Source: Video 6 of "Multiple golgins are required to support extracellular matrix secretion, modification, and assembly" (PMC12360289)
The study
The authors use CRISPR to knock out either of two cis-Golgi golgins, GMAP210 or Golgin-160, in human RPE1 retinal pigment epithelial cells, and test what each does in Golgi organisation and in the secretion and modification of extracellular matrix proteins.

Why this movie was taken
It is one of a set of cargo-transport (RUSH) assays comparing wild-type and knockout cells. This is a Golgin-160 knockout cell (clone KO2). It stably expresses the proteoglycan biglycan tagged with streptavidin-binding protein and mScarlet-i (magenta). An unlabelled KDEL-streptavidin hook holds the biglycan in the ER until added biotin competes it off. Mannosidase II-BFP (green) marks the Golgi. Single panel, single-plane spinning disk confocal, one frame every 500 ms. The printed clock (mm:ss) is time after biotin addition and runs from 10:00 to 39:57. Scale bar 10 µm.

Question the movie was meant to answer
After biotin addition, where is the tagged biglycan over time relative to the Golgi marker in a cell lacking Golgin-160, and how does the timing compare with wild-type cells?

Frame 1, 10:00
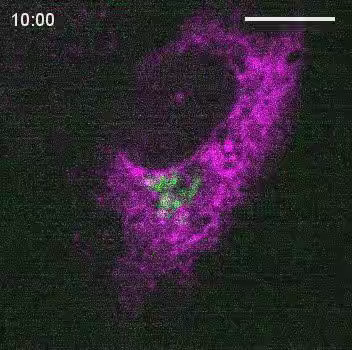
This RPE1 cell is ten minutes into a synchronised release of biglycan, and most of the cargo still appears to be in the ER. Biglycan is a small secreted proteoglycan. Its core protein is made in the ER, leaves in COPII carriers at ER exit sites, and crosses the Golgi, where its glycosaminoglycan chains are built and sulfated before secretion into the matrix. Here the KDEL-streptavidin hook held it in the ER until biotin took over the binding sites, so its position now reports how far the released pool has travelled.

The tagged biglycan fills a reticular network that surrounds the nucleus and extends into the periphery, as expected for ER. Mannosidase II, a Golgi glycan-trimming enzyme, marks a cluster of separate elements beside the nucleus. Most of these elements carry little biglycan, but a few at the cluster's edge contain both signals. Those could be the first arrivals, or ER lying too close to resolve. A few brighter biglycan spots outside the Golgi may be ER exit sites, carriers or dense ER.

Golgin-160 is a cis-Golgi coiled-coil protein, linked in other work to dynein recruitment and Golgi positioning. The experiment asks whether cargo reaches and leaves the Golgi on a normal schedule without it; judging that needs the matched wild-type movie.

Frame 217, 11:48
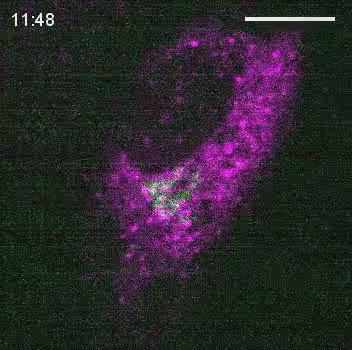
The released biglycan is now leaving the ER and entering the Golgi. Its smooth reticular pattern breaks up into bright puncta, obvious from about 10:54 around the nuclear rim and through the cytoplasm, while the network between them dims. Cargo is probably concentrating at ER exit sites and in the carriers that form from them. Some puncta, such as one at the nuclear rim far from the Golgi, stay nearly in place, as exit sites would; single carriers cannot be tracked at this sampling.

Biglycan overlaps the mannosidase II elements gradually, first along the cluster's outer edge and the side away from the nucleus, then over roughly half of the marked area by 11:48. Several elements remain cargo-poor, so filling is uneven, perhaps because separate elements receive carriers independently. Fading of mannosidase II, probably bleaching, exaggerates the mixing, but biglycan inside the elements also rises above its surroundings as the ER dims. Cargo can therefore reach the Golgi without Golgin-160, with much still outside it.

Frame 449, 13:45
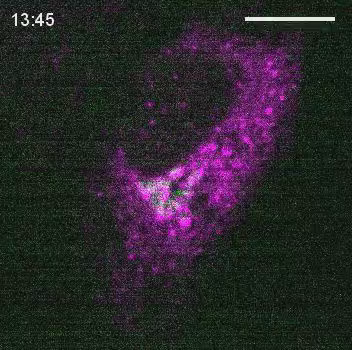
The Golgi is now taking in biglycan faster than it loses it, so cargo is moving from a dispersed ER pool into the juxtanuclear elements. Between 11:48 and 13:45, biglycan brightens across most mannosidase II elements, first in those on the side away from the arm of cytoplasm beside the nucleus, then in the elongated ones nearest that arm by 13:45. Meanwhile the network thins, most clearly in the cytoplasm beyond the Golgi, although the arm still holds many puncta.

One small mannosidase II element stays cargo-poor throughout while its neighbours fill. This supports the idea that elements load independently, perhaps because they are poorly connected, though wild-type Golgi can also fill unevenly.

Just outside the cluster, a large biglycan spot becomes distinct by about 12:27 and persists. It carries weaker mannosidase II than the main elements, but more than equally bright biglycan spots in the arm, so it is probably a small detached Golgi element accumulating cargo rather than a passing carrier; marker blur from the nearby cluster, or a pre-Golgi intermediate close to it, remains possible. No clear Golgi exit is visible yet.

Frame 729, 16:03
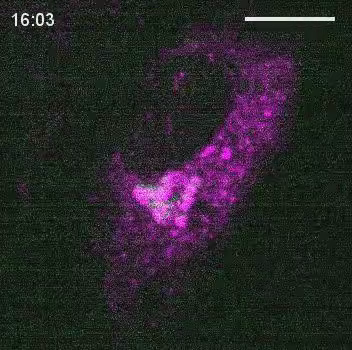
The Golgi has become the main biglycan compartment, as import continues to outpace any loss. Biglycan brightens across nearly the whole mannosidase II cluster, most steeply up to about 15:15 and then more slowly, and the elongated elements facing the cytoplasmic arm catch up with the rest. Filled elements now outline an almost closed loop around the small cargo-poor one, which stays poorly loaded while its own marker fades. That element may be poorly connected to its neighbours, or lie in a cisternal region biglycan has not reached.

The supply is shrinking: the arm and the cytoplasm beyond the Golgi dim and many small puncta are lost, though a diffuse ER-like pool remains. Two large biglycan spots beside the nucleus in the arm stand out more. The outer one has stayed almost in place since the start of the movie and showed no mannosidase II even before the marker faded, so it is probably not a Golgi fragment; an exit site, a pre-Golgi intermediate or a lysosome would fit. The inner one shifts by about a micrometre and looks more mobile. No wave of post-Golgi carriers is evident yet.

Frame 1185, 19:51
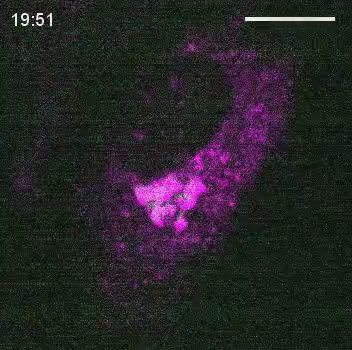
The Golgi still holds most of the biglycan, but its gain now looks small, so import and export may be approaching balance as the ER supply runs down. The cytoplasm beyond the Golgi and the far end of the arm dim further, while the mannosidase II cluster stays strongly loaded throughout. Narrow cargo-poor, mannosidase II-positive strips persist between the filled lobes, which suggests that biglycan and the enzyme occupy partly different cisternal regions or poorly connected elements.

The two large spots in the arm behave differently. The one nearest the nucleus loses its compact form by about 17:21; it may have delivered cargo to the Golgi, though fragmentation or drift out of the focal plane is also possible. The outer one dims after about 18:00 but stays in place through 19:51, as expected of a fixed exit site or a long-lived organelle rather than a carrier. Fine curved biglycan profiles cross the arm at 17:21, probably tubular carriers or their tracks. By 19:15–19:51, smaller puncta gather beside the Golgi. These could be early exit carriers or late arrivals; without resolved direction, export remains unproven.

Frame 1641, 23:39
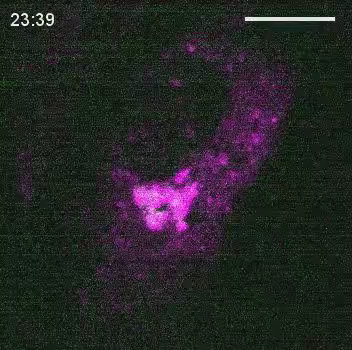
The Golgi is still gaining biglycan, so import exceeds export again before the two level off: the loaded cluster's footprint grows from about 24 to about 27 µm² by 22:40, then holds steady to 23:39. The surrounding cytoplasm and arm dim modestly, so the remaining ER-like pool is still draining, although mScarlet bleaching could contribute.

The loaded elements also become more continuous. The small lobe on the side away from the nucleus, which is the spot that first stood out beside the cluster at about 12:27, touches its neighbour by about 21:45, and the cargo-poor gaps narrow to a small central hole by 23:39. Cargo may be spreading into unfilled cisternae, or elements may be moving together or fusing; one optical plane cannot separate these.

Along the nuclear edge of the arm, scattered biglycan spots give way to a linear chain by 21:45. At 22:03–22:06 it becomes one curved tubule about 3 µm long that touches the Golgi, and it shortens back against the Golgi by 22:12. A bright, compact element lies beside the Golgi at 23:39. Late carriers probably gather there along microtubules, but a tubule that left the Golgi and retracted could look similar. The outer spot in the arm stays almost in place throughout, more like an exit site or a long-lived organelle. Sustained export is still not evident.

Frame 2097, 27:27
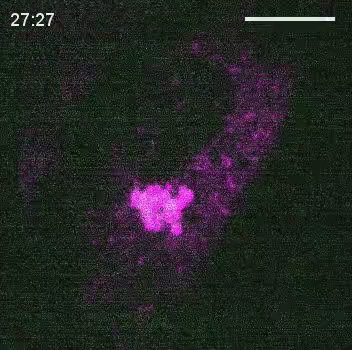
The Golgi keeps concentrating biglycan and is becoming a more compact, continuous store, with no net emptying about twelve minutes after cargo had spread across most of it. The bright element beside its nuclear edge links to the cluster by 24:57, flattens into an arch against it by 25:33 and is no longer separate by 26:12. This favours late delivery over the exit tubule I left open, though movement out of the focal plane could also remove it from view.

The central cargo-poor hole nearly closes by 27:27, probably because neighbouring cisternae fill or pack together. The small lobe on the side away from the nucleus separates by 24:57 and touches the cluster again by 27:27, so its earlier joining was not a lasting fusion.

The arm dims slightly, but its near-stationary spot persists, suggesting a small residual pre-Golgi pool or a long-lived organelle. A few puncta beyond the Golgi could be exit carriers, but their direction is unresolved. Mannosidase II is now too faint to show sub-Golgi position.

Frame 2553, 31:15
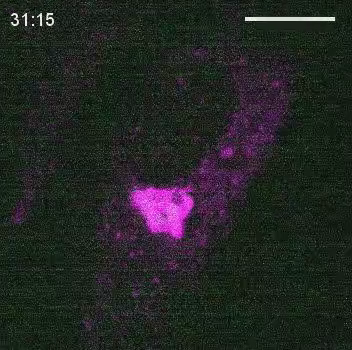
The Golgi still retains most of the biglycan more than 31 minutes after biotin, with no sign of net emptying, so any export is slow or offset by late import. Its loaded elements continue to pack into one compact mass. The small lobe on the side away from the nucleus, which had joined and separated before, is attached by 28:06 and remains so to 31:15, although contact in one plane does not prove membrane fusion.

At the nuclear edge, faint biglycan profiles appear over a notch in the cluster at 28:45, arch across it by 29:21 and enclose it at 30:00. The notch reopens at 30:39, then a thin straight bridge spans it at 31:15. Mobile tubules linking neighbouring elements, or late carriers arriving, would explain this; a tubule leaving is also possible.

In the arm, one near-stationary spot persists while its neighbour fades, leaving a smoother, dim ER-like pool. Scattered puncta beyond the Golgi show no clear outward wave.

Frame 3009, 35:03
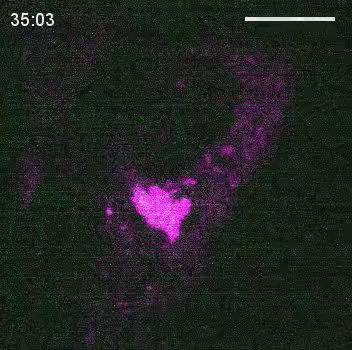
The Golgi still holds most of the biglycan 35 minutes after biotin, but its store has stopped growing: the loaded footprint slips from about 28 µm² near 31 minutes to about 25 µm² by 35:03. Tighter packing, drift out of the plane or slow export could each cause so small a fall, and the near-saturated display hides changes inside the cluster. Its central cargo-poor hole is gone by 31:54, while the lobe facing away from the nucleus narrows into a tapered tip.

Traffic persists at the nuclear edge. The bridge over the notch is lost by 31:54, the notch widens by 34:27 as faint biglycan profiles appear above it toward the arm, and a short, bright element lies there at 35:03. Spots also line up in the arm near the long-lived stationary one, so late delivery is plausible; an exiting tubule would look similar.

On the opposite side, a punctum appears by 31:54, brightens and hovers about 5–6 µm from the Golgi through 34:27. It then runs inward about 4–5 µm within nine seconds, roughly 0.5 µm/s, and stops about 2.5 µm from the Golgi by 34:36, where it stays to 35:03. Movement toward the Golgi is the direction expected of dynein, so it is unlikely to be a departing carrier; an endosome, a lysosome or a late pre-Golgi carrier would fit. If dynein moves it, such movement does not need Golgin-160.

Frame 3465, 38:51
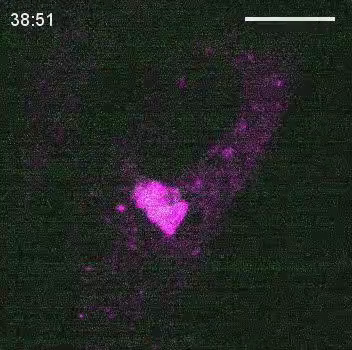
Export from the Golgi can now be followed directly. At 37:54 a biglycan punctum lies about 1.5 µm from the Golgi margin on the side away from the arm; it runs outward at about 0.6 µm/s and stops about 11 µm away at 38:09. A second sets out at 38:00 from within a micrometre of the margin, takes a similar path and is about 14 µm away by 38:27, at about 0.5 µm/s. These speeds suggest microtubule motors, so the puncta are probably post-Golgi carriers heading to the periphery; fusion with the plasma membrane is not resolved.

The Golgi still holds most of the biglycan, but its loaded footprint shrinks from about 25 to about 22.5 µm² while its edge stays sharp. Export probably contributes, though compaction or a shift in the plane could too, and near-saturated display prevents an exact estimate.

Golgi membranes keep rearranging at the nuclear edge. The notch stays open through 37:36, a thin biglycan-positive process runs from it toward the arm at 38:15, and by 38:51 fainter membrane encloses it. A tubule linking, entering or leaving the Golgi would each fit. The punctum that ran inward earlier lingers beside the Golgi, briefly elongating at 37:36, without outward travel. The arm's near-stationary spot persists above a dim residual ER-like pool.

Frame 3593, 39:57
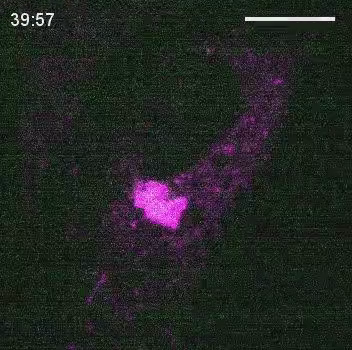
The movie ends with the Golgi still holding most of the biglycan 40 minutes after biotin, while export continues and its loaded footprint shrinks further, from about 22.5 to about 20.5 µm². Cargo therefore enters and leaves the Golgi without Golgin-160, although only a small part has visibly gone. Packing or movement out of the plane could account for some of the shrinkage.

Another probable post-Golgi carrier departs in the last seconds. A punctum that has sat about 3 µm from the Golgi since about 39:36 moves outward from 39:48 and stretches, and by 39:57 it is a tubule about 3 µm long lying 8–11 µm from the Golgi. Its outward run and stretched shape suit motor-driven transport along a microtubule; its budding from the Golgi is not seen.

Golgi-edge membranes remodel within seconds. Biglycan-positive membrane encloses the notch again at 39:12, a thin process reaches from it toward the arm at 39:36, and the notch is open by 39:57. Repeated closing and opening suits mobile tubules better than a lasting fusion. The tapered tip also blunts. The lingering punctum on the other side draws closer to the Golgi, elongating at 39:00–39:12, and can no longer be told apart from other spots there after about 39:30. The arm's near-stationary spot and dim ER-like pool persist.

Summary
Biotin frees biglycan from its ER hook, so one cohort of this secreted proteoglycan travels from ER to Golgi together. At 10:00 the cargo still fills the ER network, and most mannosidase II-marked Golgi elements hold little. From about 10:54 it concentrates into puncta, probably ER exit sites and carriers, as the network dims. By 11:48 it overlaps roughly half of the Golgi marker area, by about 15:15 most of it, and by 16:03 the Golgi is the main biglycan compartment, although single elements fill unevenly. Of two large spots beside the nucleus, one loses its form by about 17:20; the other stays in place to the end.

The loaded Golgi grows again between about 20:00 and 23:00, to some 27 µm², and becomes a continuous mass whose central cargo-poor hole closes by 31:54. It stays near that size until about 34 minutes, then shrinks by about a quarter to the end. Outward carriers are seen leaving its neighbourhood at 37:54–38:27 and 39:48–39:57, at about 0.5 µm/s or faster. At 39:57 the Golgi still holds most of the visible biglycan.

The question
Without Golgin-160, biglycan is mostly in the ER at 10:00, overlaps about half of the Golgi marker by 11:48 and most of it by about 15:15, and is still concentrated there at 39:57 with export under way. In the paper's wild-type cell, filmed from 15:00, overlap reaches half at about 17:40 and most by about 19:40; that Golgi also stays loaded to 44:57 with only sparse peripheral carriers. This knockout cell is therefore not slow to load: it starts about six minutes earlier, but takes longer from half to most (about 3.5 against 2 minutes). A diffuse pool also remains outside its Golgi at 40 minutes, whereas the wild-type cytoplasm is almost clear by about 30. Long Golgi retention is common to both.

These are single cells and may differ in expression, biotin arrival and focus, so they do not establish an effect of Golgin-160 on timing. Several cells per clone are needed. Mannosidase II fades in the knockout movie, probably by bleaching, so later Golgi identity rests on continuity with the earlier cluster; near-saturated display hides changes inside it.

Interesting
1. The Golgi retains biglycan for over 20 minutes after filling, and the wild-type cell does much the same, so retention probably belongs to this cargo or assay rather than to the knockout. It may reflect time spent building glycosaminoglycan chains, or late supply. The late shrinkage together with outward carriers suggests that export has begun by about 38 minutes, though packing or focus could add to the shrinkage. Unsaturated imaging, a block on new ER exit after filling and secretion assays in wild-type, knockout and rescued cells would separate these.

2. A small mannosidase II-positive element stays cargo-poor to 16:03 while its neighbours fill. The wild-type Golgi also fills unevenly, with a cargo-poor centre at 19–20 minutes, so unevenness alone is not a knockout effect. The element may be poorly connected, or part of a cisternal region biglycan reaches late. Photobleaching recovery of a Golgi enzyme would test connectivity; super-resolution with cis and trans markers would test cisternal position.

3. One biglycan spot in the arm beside the nucleus stays within about 2 µm of one place from 10:00 to the end, dimming but never lost, and shows no mannosidase II even before the marker fades. It could be a persistent exit site, a stalled intermediate or a lysosome. Its persistence is certain, its identity a guess. Live SEC31, ERGIC-53 and LAMP1 markers would distinguish these.

